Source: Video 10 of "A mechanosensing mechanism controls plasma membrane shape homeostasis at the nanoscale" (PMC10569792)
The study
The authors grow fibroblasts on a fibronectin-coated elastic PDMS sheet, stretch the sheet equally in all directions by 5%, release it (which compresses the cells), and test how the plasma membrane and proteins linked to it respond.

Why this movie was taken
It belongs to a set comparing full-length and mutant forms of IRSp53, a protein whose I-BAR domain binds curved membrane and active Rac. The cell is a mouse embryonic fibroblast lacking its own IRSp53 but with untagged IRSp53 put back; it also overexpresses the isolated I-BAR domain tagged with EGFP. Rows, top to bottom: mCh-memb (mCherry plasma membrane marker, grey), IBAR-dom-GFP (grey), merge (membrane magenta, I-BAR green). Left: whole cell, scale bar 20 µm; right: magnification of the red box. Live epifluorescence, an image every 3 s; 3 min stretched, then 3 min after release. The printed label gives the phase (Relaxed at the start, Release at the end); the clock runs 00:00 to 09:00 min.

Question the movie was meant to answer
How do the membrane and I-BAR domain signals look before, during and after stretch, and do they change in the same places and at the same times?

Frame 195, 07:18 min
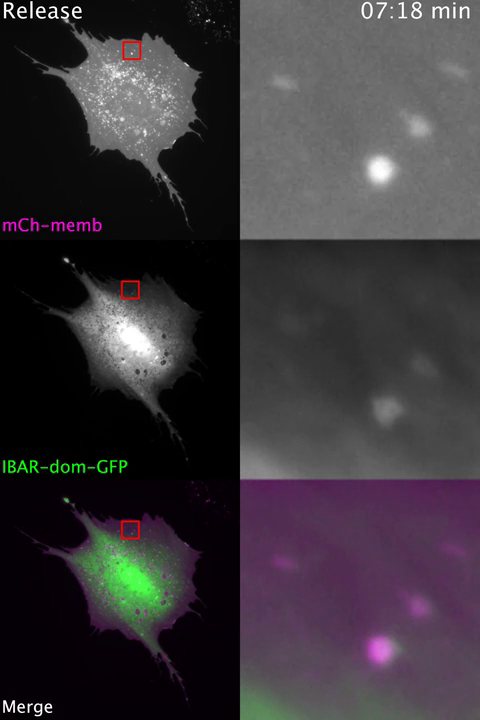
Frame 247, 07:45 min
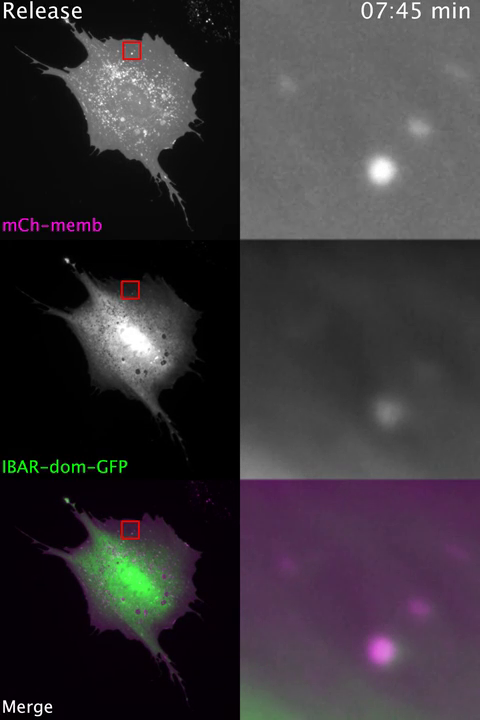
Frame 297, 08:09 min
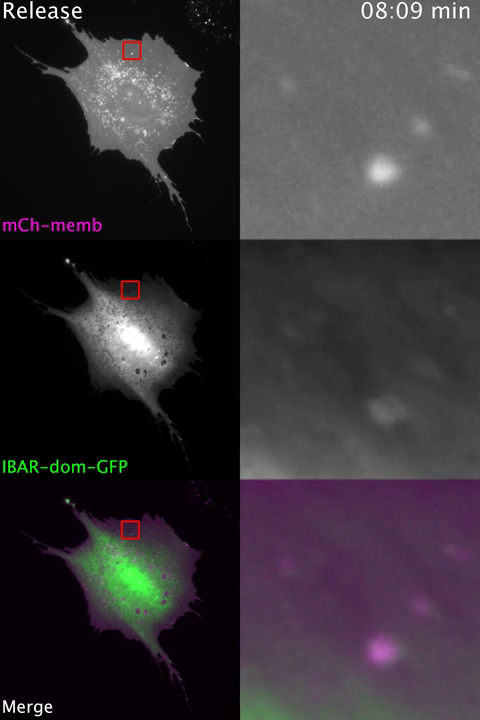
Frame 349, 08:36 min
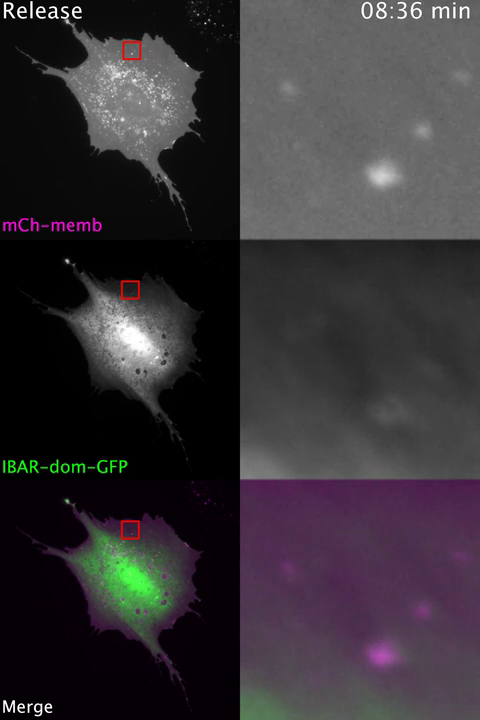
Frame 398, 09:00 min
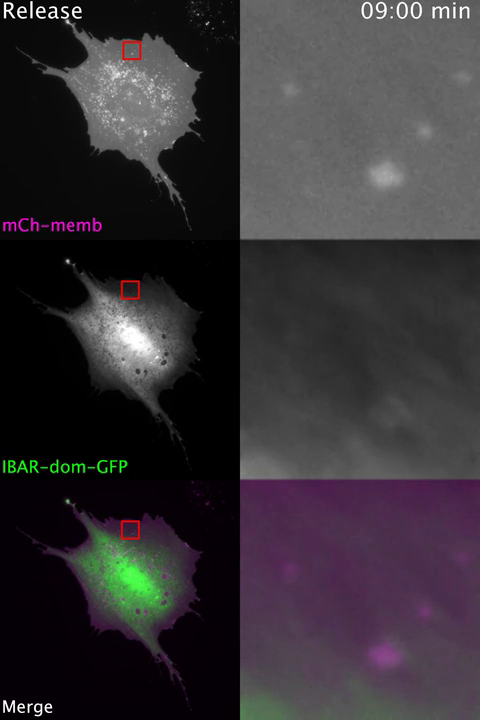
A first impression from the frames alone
The I-BAR domain leaves the largest membrane structure before the membrane clears. Seen: from about 07:57 to 08:54 the I-BAR patch fades to a barely visible smear while mCh-memb at the same site stays bright and clear; my earlier notes estimated about 70% loss against about 45% at similar focus. Known: the I-BAR domain binds outward-curved membrane and active Rac. Inference: a bulge that simply flattens should lose both signals together, so this order suggests cytoplasm is expelled first, the domain unbinds as curvature or Rac falls, or the bulge collapses into a closed fold or internalised compartment.

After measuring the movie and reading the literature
Curvature-sensing domain fades faster from one membrane bulge
In one large bulge left after a stretched cell is released, the membrane-binding I-BAR domain loses about 70-80% of its late signal while the membrane marker loses about 50%, but the same images are already in the paper and the paper's average over cells shows the opposite order.

First, what is missing: the tests that would assign a cause (volume marker, z-stacks, Rac sensor, more cells with this construct) cannot be run from these movies, and the one population test available, the paper's own average, goes against a general rule.

Releasing the stretch leaves surplus membrane as bright spots in the magnified lamella. In the largest, the reader saw the I-BAR signal vanish while membrane stayed. The pixels agree for this one structure. Between 117-126 s and 174-183 s after release the membrane loses 45% and the I-BAR domain 70%. At time points of matching sharpness the I-BAR domain keeps 22-23% and membrane 47-53%. Membrane clipping, which spoils earlier time points, has ended, and background dimming is only 7-8% in each channel. Biased background might reduce the I-BAR loss to about 63%.

The limits are considerable. The I-BAR signal first rises 1.5-1.8-fold, the recruitment lag that the authors report; measured from the moment of release, the two channels end close together. The picture is late arrival and then faster departure. Two smaller neighbours show the same order inside the window, but share its focus and background; judged by each channel's own maximum, the order is clear in 2 of 5 structures, and in 0 of 2 usable spots elsewhere in the cell.

Figure 3-figure supplement 1E seems to print this very pair of structures, with the I-BAR domain nearly gone at 180 s and membrane remaining; panel J beside it plots the opposite average. The event is thus in the paper, though not discussed in the text found.

No other movie carries the I-BAR domain alone. Early protein loss occurs in 0 of 6 full-length spots, 6 of 8 noisy W413G spots, and 1 of 7 interpretable spots with protein lacking the I-BAR domain. W413G keeps its I-BAR domain, but each construct is one cell, so this is no more than a hint.

The economical reading is that the bulge opens and broadens, curvature drops and the domain leaves while membrane is still spreading: the spot widens as it dims, the authors' model has this sequence for IRSp53, and purified I-BAR sorts by curvature. Draining of cytoplasm would give much the same curve; a Rac change or closed fold is untested. The observation stands for one bulge; the cause does not follow, and interest is low.

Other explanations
1. Loss of cytosolic volume from the bulge, about 30%. FOR: the construct is largely cytosolic here; volume can fall faster than membrane area. AGAINST, weakly: Delta-I-BAR, also largely cytosolic, outlasts membrane in 6 of 7 interpretable puncta, but in a different single cell. Undecided without a volume marker.
2. Channel-specific focus or sloping background, about 15%. FOR: refocus steps bracket the window, empty-site bias reaches 3000, R=36 loses the I-BAR signal, and all structures share the field. AGAINST: the gap survives the matched-focus pair, R=18-30 and a worst-case offset, and is visible by eye.
3. Collapse into a closed fold or internalised compartment, about 10%. FOR: a compact membrane residue remains. AGAINST: it does not move away and goes on dimming and broadening. Not resolvable here.
4. Bleaching or mCh clipping making the order: largely excluded inside the window; clipping does prevent a reliable comparison before t=117.

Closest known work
PMC10569792 (opened, the source) is the nearest: same structure in a figure, lag and slow decay reported, model predicts loss of IRSp53 with curvature; its average for this construct has the opposite late order. Left as new: only the numbers for this one structure and the remark that the printed example departs from the printed average.
PMC4634128 (opened, passages): purified IRSp53 I-BAR sorts by negative curvature; in vitro, no time course of a collapsing cell bulge in the passages read.
PMC4490354 (opened, passages): stretch release makes 0.5-1 micron reservoirs, resorbed in about 2 min; no I-BAR signal in the passages read.
PMC9091223, PMC8589976, PMC2682576, PMC6385187, PMC8185649 (not opened, search abstracts only): BAR kinetics, curvature templates, I-BAR in filopodia, saddle curvature.

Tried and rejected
Whole-cell puncta in Video 10: only 2 of 43 had usable I-BAR signal and both kept more I-BAR than membrane; too few for a population test, but against the claim. Fixed-position ROIs in other movies gave a false late protein loss for Delta-I-BAR because structures drift; replaced by tracking. Late I268N points drop abruptly and its 4 edge puncta were rejected. R=36 ROI rejected (cytosol slope). The merge panel does not rescue clipped mCh: caps at about 225. Declipping matched artificially clipped data to about 1.5% but is unstable at t=0-60 (74k to 105k). Correction to my first draft: W413G is 6 of 8, not 5 of 8; Delta-I-BAR is 6 of 7 interpretable; the middle structure is near equal only by own maximum, and within the window follows the same order.

